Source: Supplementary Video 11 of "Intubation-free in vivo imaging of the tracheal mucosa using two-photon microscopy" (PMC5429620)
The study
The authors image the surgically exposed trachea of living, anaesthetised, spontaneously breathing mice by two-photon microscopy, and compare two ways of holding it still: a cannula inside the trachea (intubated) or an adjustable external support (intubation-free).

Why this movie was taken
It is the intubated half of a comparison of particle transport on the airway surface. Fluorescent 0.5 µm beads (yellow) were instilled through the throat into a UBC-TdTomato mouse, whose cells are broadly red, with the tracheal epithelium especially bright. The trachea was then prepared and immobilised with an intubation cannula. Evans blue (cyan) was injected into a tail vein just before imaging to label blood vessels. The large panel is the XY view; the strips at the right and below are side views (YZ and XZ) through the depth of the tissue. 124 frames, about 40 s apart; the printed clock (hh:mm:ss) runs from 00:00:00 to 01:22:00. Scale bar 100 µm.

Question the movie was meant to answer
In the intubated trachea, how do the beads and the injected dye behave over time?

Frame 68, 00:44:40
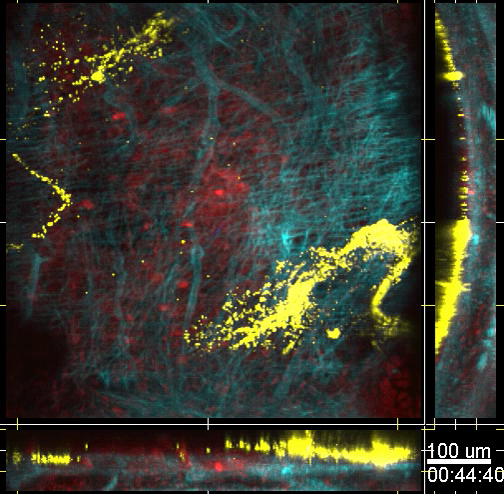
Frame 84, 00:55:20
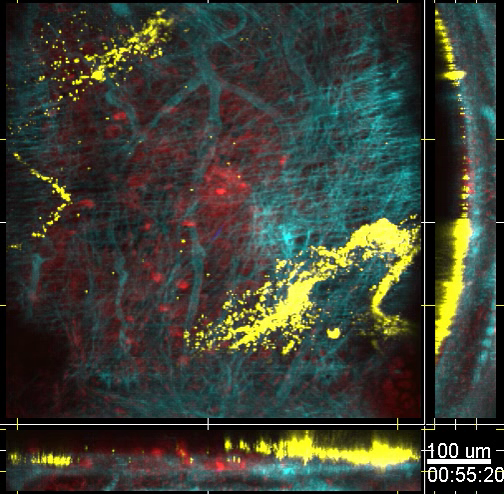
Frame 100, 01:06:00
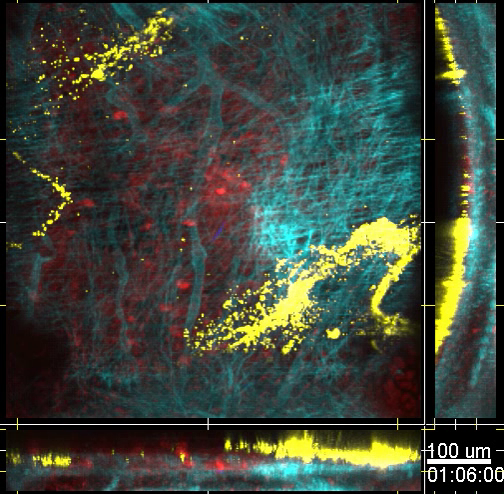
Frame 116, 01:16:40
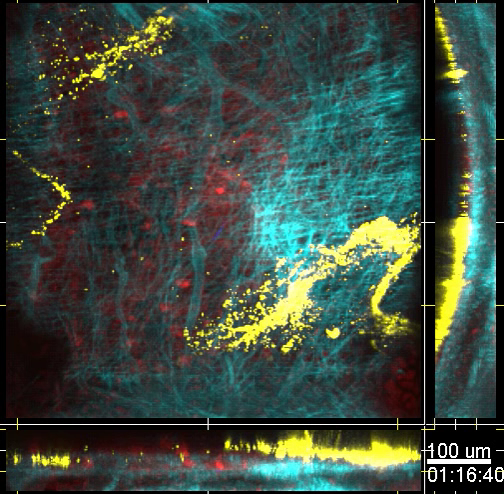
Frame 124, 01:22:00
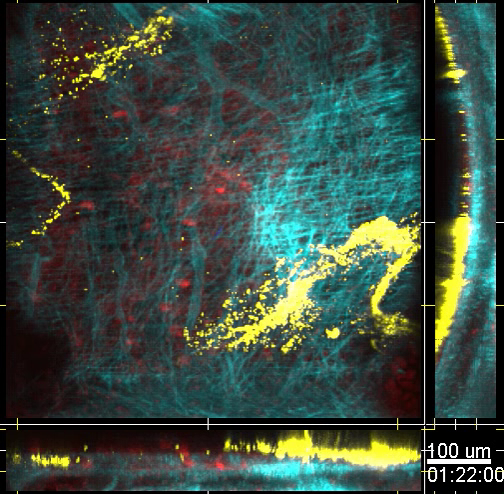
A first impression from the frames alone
The same site gains dye twice: a second accumulation starts about 55 minutes in and then stops. Frames: after a near plateau, the compact core broadens soon after frame 84, is a fibrous patch by about frame 92 and levels off near frame 109. The bead surface keeps its depth and distant matrix changes little. Knowledge: endothelial gaps opened by acute mediators usually close within tens of minutes, while leukocyte-associated leakage comes later. Inference: a delayed inflammatory phase at the original injury is attractive because plasma dye should by then be falling. Slow dye binding, failing lymphatic drainage or accumulated laser dose are alternatives. The background explains neither the delay nor the local restriction.

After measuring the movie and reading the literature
Injured windpipe tissue gains dye in late bursts
In one intubated mouse windpipe, the spot that took up most leaked blood dye at the start gained dye again about 55 minutes later, while several other spots in the same field also brightened in separate bursts; the cause was not tested.

What could not be tested comes first. The movie carries no marker of vessel gaps or leukocytes, no second tracer and no blood pressure record, and the two-phase course failed to appear in the one other intubated movie long enough to show it (Video 3). Video 5 ends too early. So this is one core in one animal.

Within that limit the second gain is real. With beads masked, core dye reaches 112 by frame 13, stays near 107 to frame 66, then climbs from 118 at frame 83 to 182 at frame 113. The turn is at frame 81. The gain comes in two pulses, frames 82-94 and 102-106, and then nearly stops. Its centre is within about 20 pixels (roughly 30 µm) of the first leak. Depth is constant, there is no motion jump, and left-hand matrix is flat. Up to 8% of core pixels clip.

The core is not alone. The detector also finds eight rises elsewhere in the field. Six of the eight lose at least 40% of their gain within about 4-9 minutes; two do not, and neither does the core. The late map follows the early leak map (rho 0.51, above every shifted null; 0.42 after allowing for dye already present). But counted by site, only four of the eight peak in the top quarter of early leak, and two are below the median. The statement that late bursts mark old leak sites therefore holds for the core and is unproven for the rest.

The best explanation is intermittent local release of plasma dye from leaky venules. A pressure or sedation change pushing dye through gaps already open is the strongest rival, since separate sites rise together near frames 84 and 101. Entry from the outer face and laser dose are not excluded. A delayed leukocyte-driven phase fits the paper's higher cell counts after intubation but is untested here.

None of three intubation-free movies shows a burst at the main threshold; an injected burst is detected in the two tested, with much of the field masked.

The paper reports leakage in this movie but no time course; its plotted intubated curve, from dextran, is a single hump. Repeated leakage at one point, minutes apart, has been filmed in inflamed muscle venules (PMC5976979). What remains new is the tissue, the mechanical cause and the long interval. A late tracer, pressure and anaesthetic records, and sparse scanning would decide.

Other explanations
1. Detector, laser or display change at frame 84: about 3%. Left matrix flat, sites burst at different times.
2. Focus or drift: about 3%. Depth peak fixed, displacement small. The early fork event (frames 23-33) is less safe, since apparent motion there reached 0.54 px/frame in the dye texture, though only 0.18 or less in the bead/red field.
3. Slow dye binding as the sole cause: about 5%. Predicts a decelerating curve; this one accelerates after a near plateau. Binding may explain why the core keeps its dye (inference).
4. Pressure or flow surge through gaps already open: about 30%, overlapping the main reading. For: fork and core rise together near frame 84; right, core and top-left near 101-107. Against: upper right bursts earlier, alone. No blood pressure or anaesthetic record.
5. Entry from the outer face or a deep vessel: about 15%. For: at x 300-345 the deepest layer brightens with the mucosal one and was already up by frames 76-82; late dye lines the outer face in intubation-free Video 8. Against: in the core itself the mucosal layer gains most.
6. Laser dose, perhaps with bead absorption: about 15%, not testable here. Against: intubation-free movies scanned for about 60-70 min lack bursts.
7. Failed lymph drainage: about 5%. Predicts slow, broad retention; 6 of 8 other bursts fall.

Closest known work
Nearest: PMC5976979 (opened). Two-photon imaging of fMLP-treated mouse cremaster venules: leakage is local and transient; two events at one site about 5 min apart, the second larger; neutrophils near the leaking site. Same: discontinuous, repeated, site-specific leakage. Left as new: trachea, intubation instead of applied chemoattractant, a quiet interval of roughly 45 min, several foci in one field.
PMC6048163 (passages): VEGFA leak in skin starts in about 2 min and falls after about 6-12 min. Same: focal leak that ends. Differs: a single event.
PMC4152173 (passages): airway distension recruits leukocytes to tracheal venules; no leak time course in the passages read.
PMC5429620 (source, opened): leakage with intubation, no bursts.

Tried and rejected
As sole causes: global gain, focus drift, motion, clipping. Slow outward diffusion from one point: no onset-distance relation, r = -0.07. First burst detector was triggered by moving vessels and cells in the other movies; discarded, re-run with vessels masked, checked by injection in Videos 8 and 10 but not in Video 1. Masks hide 39-71% of the field; the Video 10 injection lay at the field edge. "Late bursts lie mostly at early leak sites" was withdrawn after counting: 4 of 8. Video 5 proved too short. Several literature searches gave nothing close.

